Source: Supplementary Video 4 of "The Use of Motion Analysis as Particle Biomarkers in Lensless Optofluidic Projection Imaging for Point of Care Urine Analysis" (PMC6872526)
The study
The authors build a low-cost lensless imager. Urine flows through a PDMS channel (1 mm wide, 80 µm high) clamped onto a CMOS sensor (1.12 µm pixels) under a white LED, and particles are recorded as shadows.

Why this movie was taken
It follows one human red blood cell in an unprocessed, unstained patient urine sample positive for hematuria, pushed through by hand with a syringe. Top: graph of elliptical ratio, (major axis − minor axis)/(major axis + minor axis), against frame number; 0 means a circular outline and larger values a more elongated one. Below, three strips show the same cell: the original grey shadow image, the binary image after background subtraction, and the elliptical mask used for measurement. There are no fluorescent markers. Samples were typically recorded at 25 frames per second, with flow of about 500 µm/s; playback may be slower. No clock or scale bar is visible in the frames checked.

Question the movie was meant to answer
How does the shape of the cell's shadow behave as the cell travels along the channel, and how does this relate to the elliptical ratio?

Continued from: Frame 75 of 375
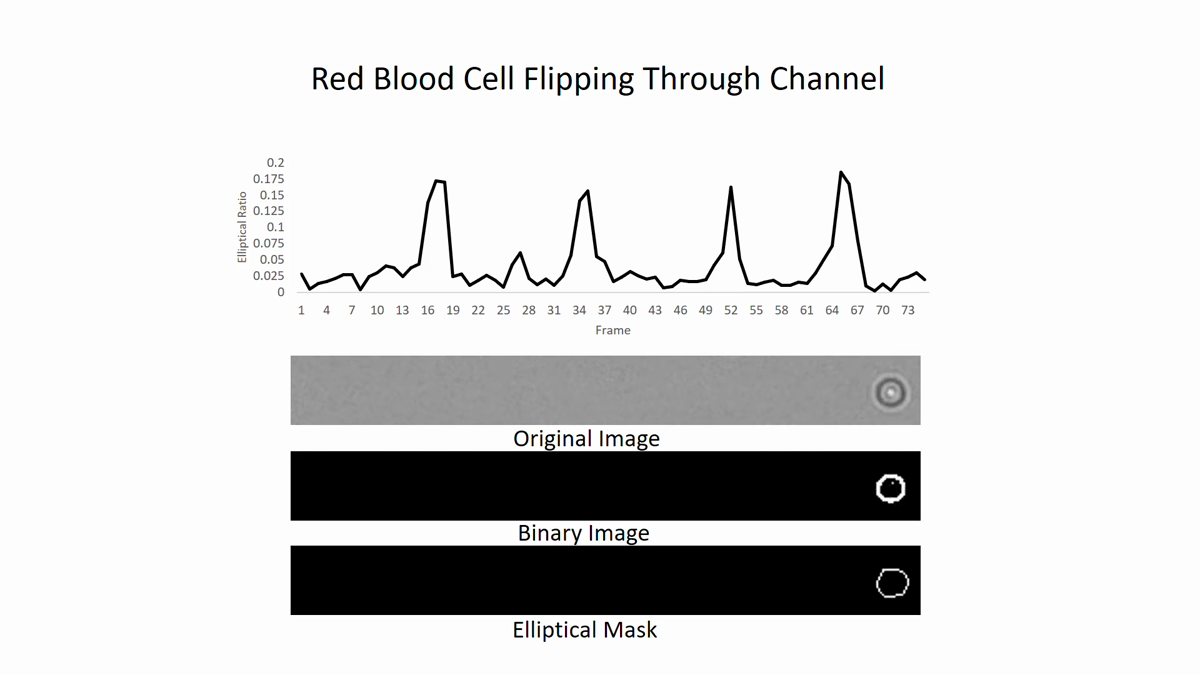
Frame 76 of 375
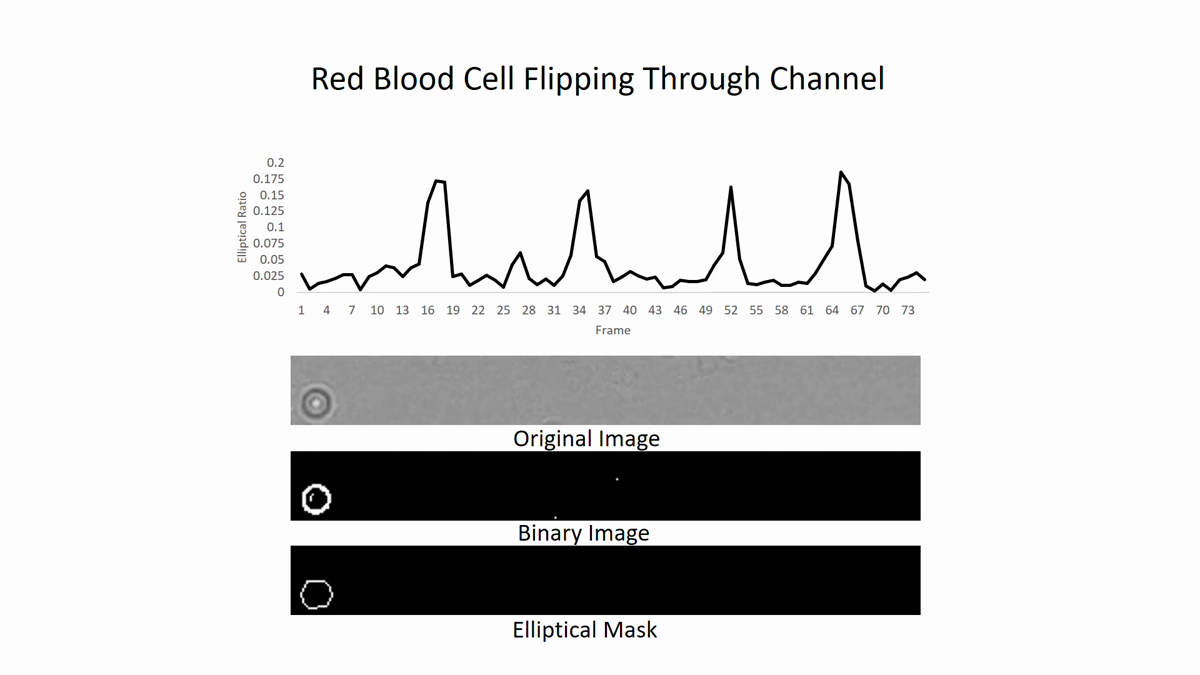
The movie has returned to the start of its recording, so this is almost certainly the same red cell replayed rather than a new cell arriving. The cell is back at the inlet end of its path in the same nearly round, face-on state as in the opening frame, and the graph is unchanged. The 375 frames therefore probably hold five repeats of one 75-frame passage, and later flips will not be independent evidence of tumbling.

Comparing the two ends of the path is still useful. The cell's shadow has similar size and rings at both, so neither its resting shape nor its height above the sensor probably changed much.

It crossed about 17 shadow widths in 74 steps. If each image pixel covers one 1.12 µm sensor pixel, the ringed shadow is about 18–19 µm across, roughly twice a red cell because diffraction spreads it. The cell then travels at about 110 µm/s at 25 frames per second, well below the typical 500 µm/s. This fits a slow layer near a wall, although a gentler syringe push may have contributed.

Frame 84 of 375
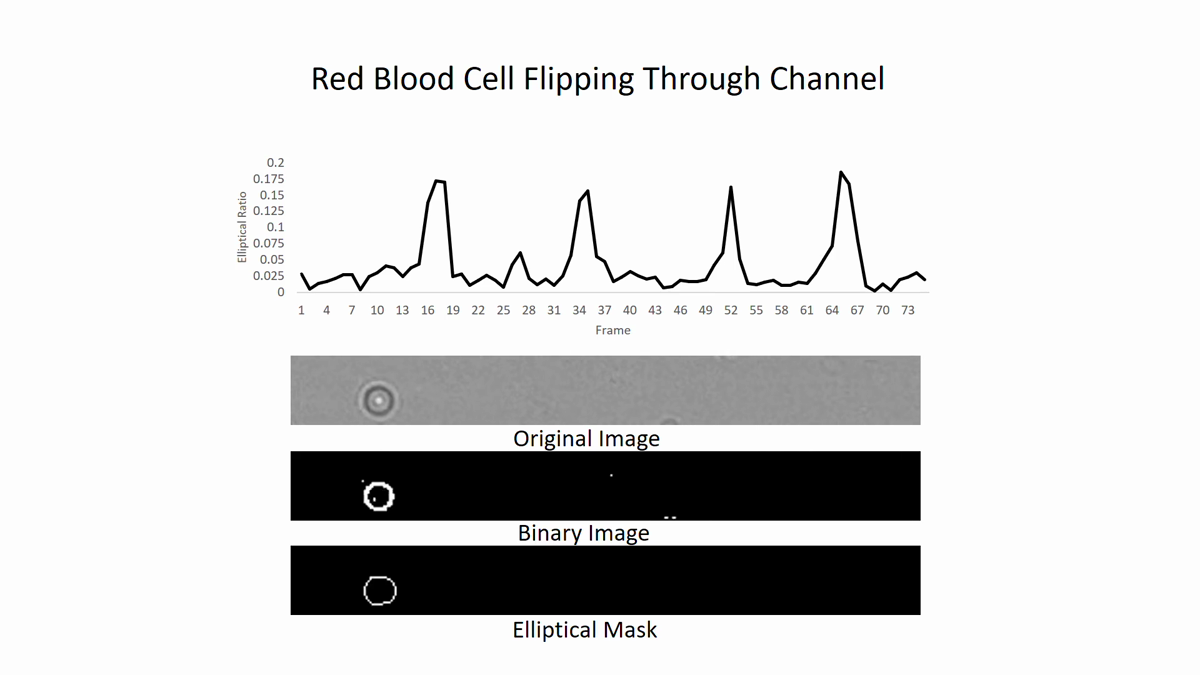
The red cell repeats its opening slow, face-on phase. Its rings stay concentric and its mask nearly round as it is carried just under two shadow widths downstream, and the faster particle at the strip's edge also returns. This confirms the replay, so it adds no new flip.

Travel and turning together do suggest where the cell rides. It advances about four shadow widths per 17-frame half-turn, roughly 75–80 µm if each image pixel covers one 1.12 µm sensor pixel. For a rigid disc four times wider than thick, that means its speed divided by the local shear is about 6 µm, whatever the frame rate. In flow that falls to zero at a wall, this ratio is close to the distance from the wall. The cell is therefore probably flipping only about 5–6 µm from the floor or roof, just enough for a disc of 4 µm radius to stand on edge. A thicker, swollen cell would sit somewhat farther away, and drag from the wall makes the estimate rough.

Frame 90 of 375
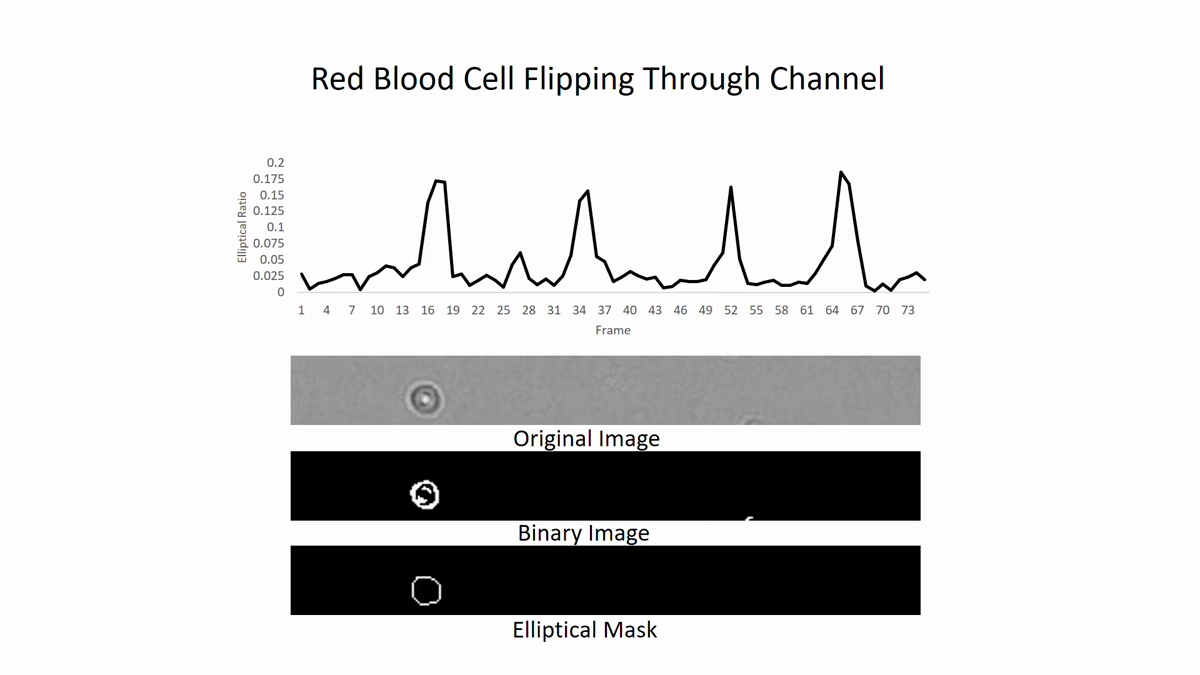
This is the replayed start of the first tip, so it adds no new event, but knowing that a flip follows strengthens the tilt reading. The red cell keeps its even forward pace and nearly round mask while its interior loses symmetry: inner arcs grow, the lower, upstream one thickens, and the bright centre ends beside a dark patch.

The interior probably changes first because of geometry. Foreshortening of a disc barely narrows its outline at small tilts, so the ratio rises late. A tilted, haemoglobin-filled disc could, however, bend and delay light unevenly between its two sides straight away.

The replay places this moment at recorded frame 15, where the ratio is about 0.045, equivalent to roughly 24° for an ideal thin disc. A rigid 4:1 disc flipping every 17 frames would then need about three more frames to reach edge-on, close to the peak at 17–18. Blur and a wobbling orbit make this agreement only rough.

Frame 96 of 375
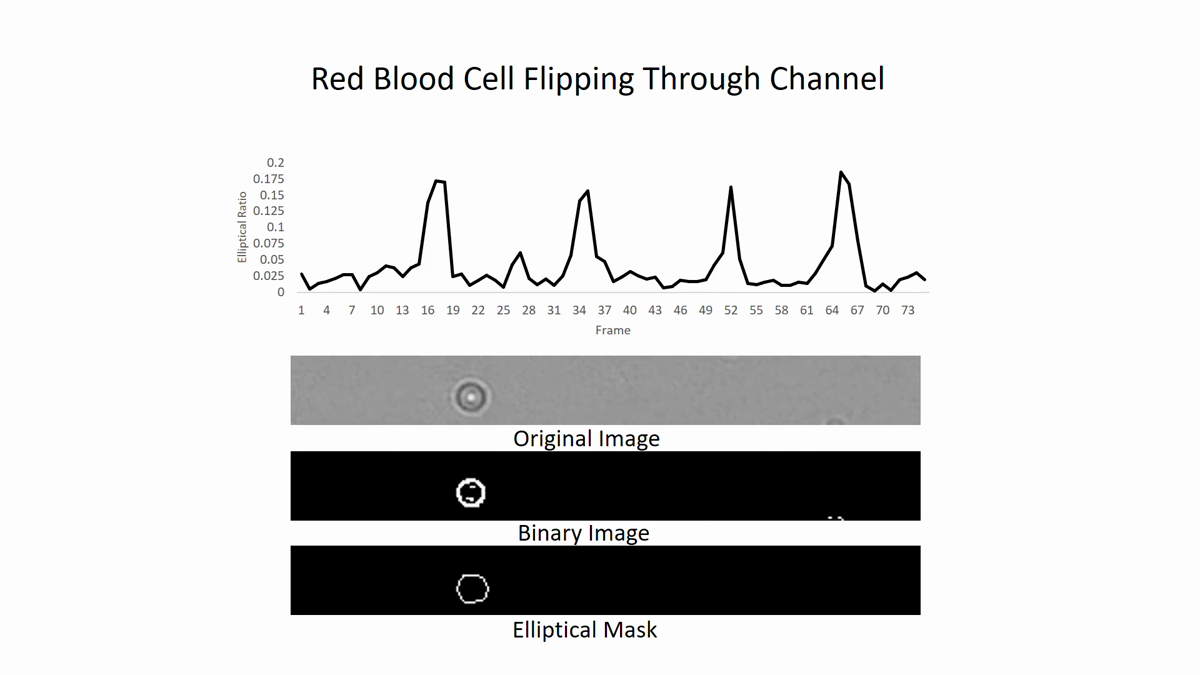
This is the replayed first flip, so it adds no independent event. It shows the red cell turning about an oblique axis that seems to hold steady throughout: its shadow narrows to an oval, shrinks to a dark patch leaning the same way, and two movie frames later the round shadow's interior gap still lies along roughly that line. It is concentric by the end. A disc foreshortens across its turning axis, so this fits rigid rotation, though a half turn cannot be told from rocking back.

The mask loses much of its area between the oval and the patch, while the graph rises only from about 0.14 to 0.17. The mask also shortens along its long axis, which foreshortening alone should not cause. The face-on outline probably includes a diffraction ring wider than the cell, so the shrinkage is not a loss of cell volume.

The ratio stays high for about three recorded frames, close to the 2.7 expected within 45° of edge-on for a 4:1 disc.

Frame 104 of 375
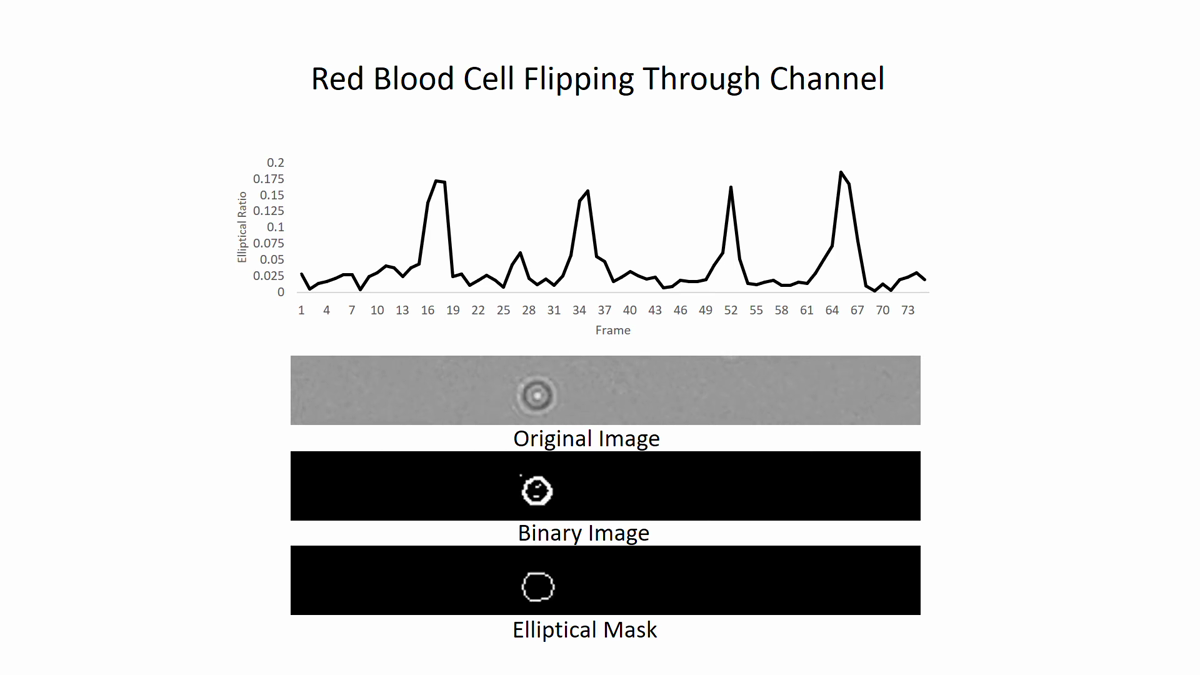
This is the replayed face-on phase after the first flip, so the red cell does nothing new, but the replay strengthens the case that the small bump near recorded frame 27 is not a turn. The bump falls about midway between the first two peaks, when a rigid disc in steady shear should lie closest to face-on and turn most slowly. The cell's rings stay concentric apart from a local notch, and its forward pace hardly changes.

The notch keeps almost the same place in the channel as the cell passes, moving from its downstream side to its upstream side; an isolated speck is then left behind there, which supports a mark fixed on the sensor or wall. With the ring opened, the mask collapses to a small inner area, then recovers once the ring closes.

A tumble makes the grey shadow itself narrow and darken, whereas here only its measurement changes. A rise in ratio is therefore best read as tilt when the shadow agrees.

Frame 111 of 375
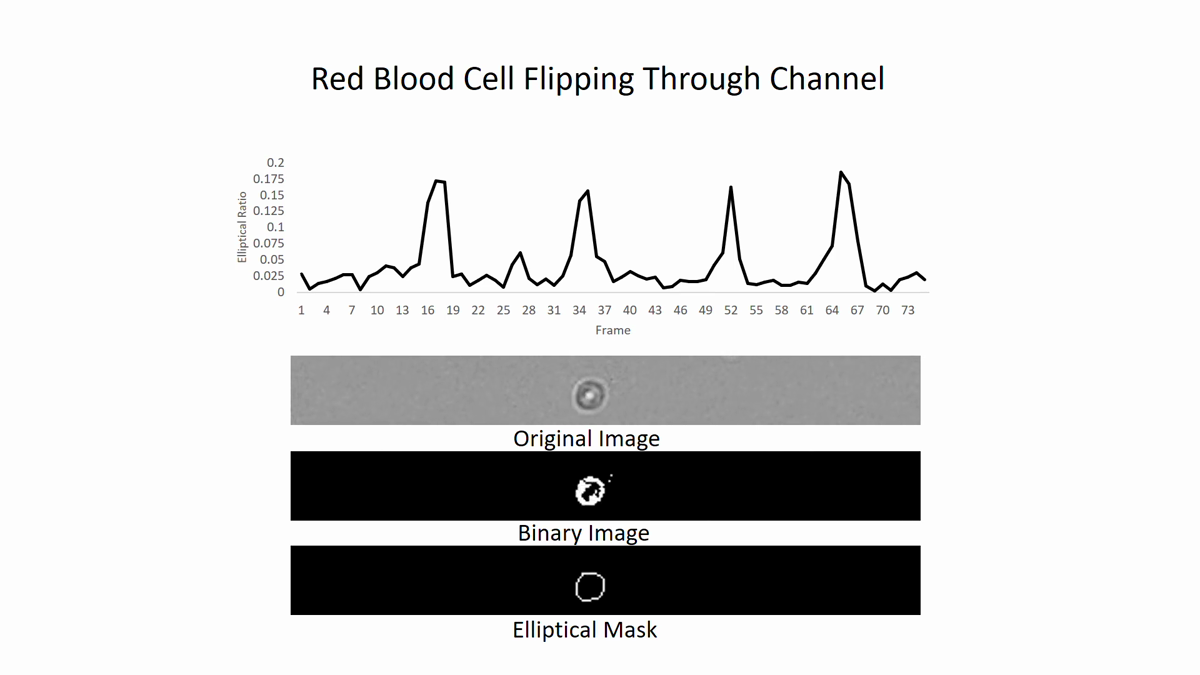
This is the replayed second flip, so it adds no new event, but its timing suits a near-rigid disc in steady shear. The red cell is still concentric at recorded frame 32, a narrow oblique oval at 34 and 35, and round again by 36, with only its interior lopsided.

The graph climbs and falls almost evenly around this flip, with about 0.055 at frames 33 and 36. A rigid disc should speed up toward edge-on and slow down in mirror fashion, so edge-on probably falls between the two ovals. Both keep a pale centre, which may mean that neither catches the cell fully edge-on, though diffraction could also leave one. The fourth flip's lopsided profile is therefore not a fixed trait of this cell.

The ratio stays above 0.055 for only about three frames, against roughly five for an ideal 4:1 disc. Blur and the rounded mask probably hide moderate tilt, as the lopsided interior suggests, so the ratio reports the flip but misses its beginning and end.

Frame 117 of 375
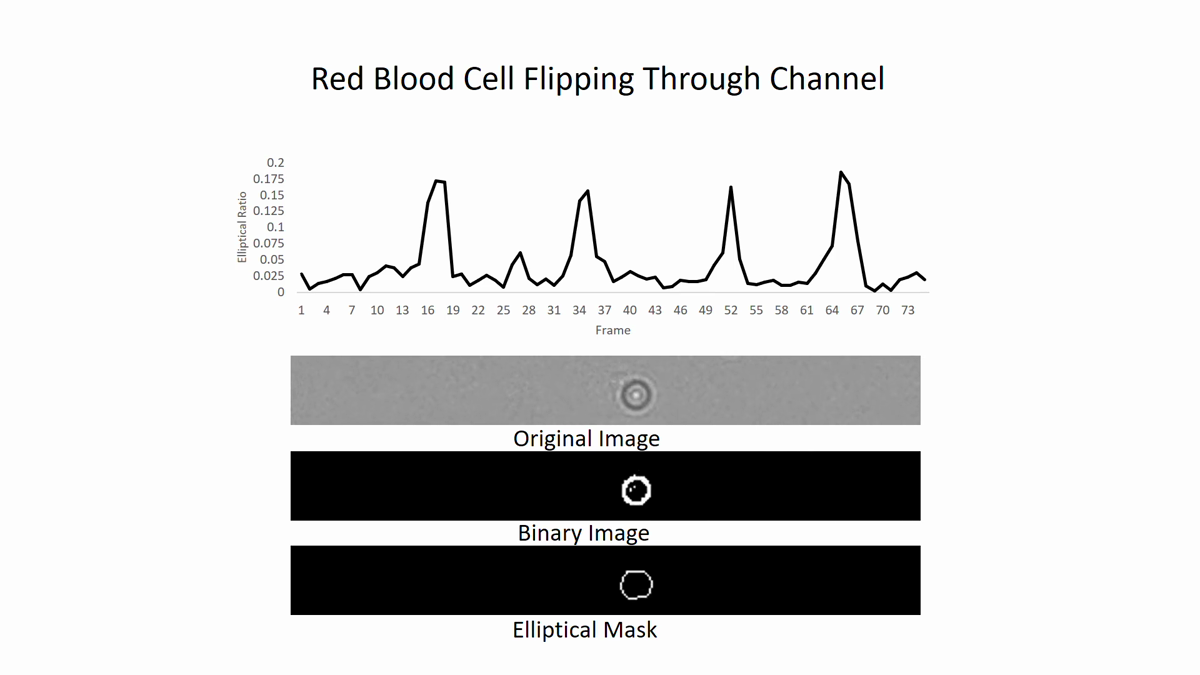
This is the replayed recovery from the second flip, so it adds no new event, but it shows how the red cell's turning slows as it approaches face-on. The bright centre starts lopsided with the lower, upstream part of the binary ring filled in; that patch clears within about three movie frames and the cell is concentric by the end. For an ideal 4:1 disc that was edge-on between recorded frames 34 and 35 and flips every 17, tilt would fall from about 40° at frame 36 to about 13° at 39 and 3° at 42. The fading asymmetry fits that pattern qualitatively, though it cannot measure the angles.

The cell's forward pace stays even, so the slowing probably comes from its orientation rather than weaker flow. Specks stay almost fixed as the cell passes, joining its upper rim without opening the ring; they may contribute to the tiny 0.03 rise near frame 40, which is not a turn.

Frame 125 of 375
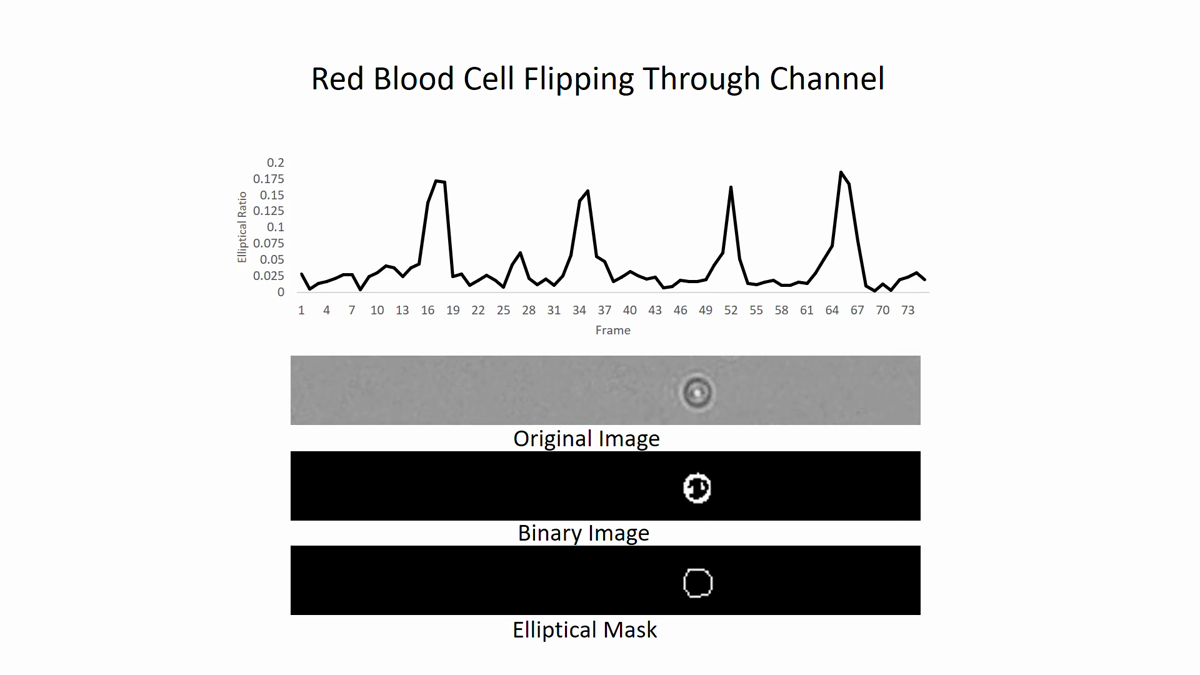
This is the replayed run-up to the third flip, so it adds no new event, but here the red cell can be followed from nearly face-on into its next tip. Its rings start concentric; small marks on the upstream and downstream sides of the centre then lengthen into arcs. In the last step the upstream arc thickens, the bright centre becomes lopsided and the mask narrows along the flow. I earlier dismissed the paired marks as not showing tilt; their steady growth suggests they may be its first sign.

Narrowing along the flow fits a disc turning about an axis mostly across it, as the coming oval does. An ideal 4:1 disc edge-on at frame 52 would tilt about 7° at frame 46, 22° at 49 and 33° at 50. The graph reads only about 0.04 at 50, half the expected value.

The upstream side also thickened after the second flip, where a continuing turn should mirror the tilt, so the interior does not exclude rocking.

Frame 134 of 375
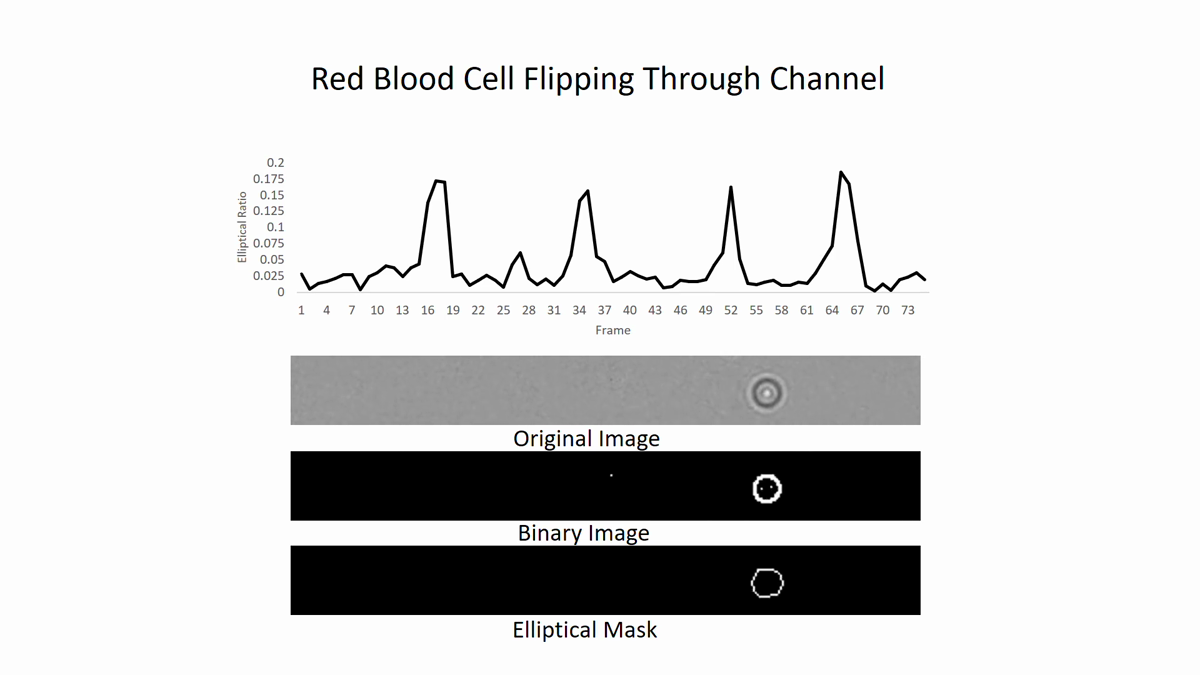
This is the replayed third flip and recovery, so it adds no new event, but it captures the red cell close to edge-on. At recorded frame 52, its shadow is a small, dark oval lying mostly across the flow with no pale centre, unlike the second flip; two frames later it is round with uneven inner arcs, and by 56 it is concentric.

The graph is nearly symmetric, about 0.06 and 0.05 on either side of the single-frame peak. An ideal 4:1 disc should still be tilted about 53° then, giving about 0.25, so the ratio probably jumps only when the shadow's ring collapses into a patch. The arcs do not clearly swap sides after the flip, so on their own they cannot exclude rocking. The oval's lean says more: it is opposite to the second flip's, as half-turns about a tilted axis would give.

The cell ends near frame 59, midway between the third and fourth peaks, where a turning disc should lie flattest. A late short step followed by a long one is probably playback timing, since overall travel stays on pace.

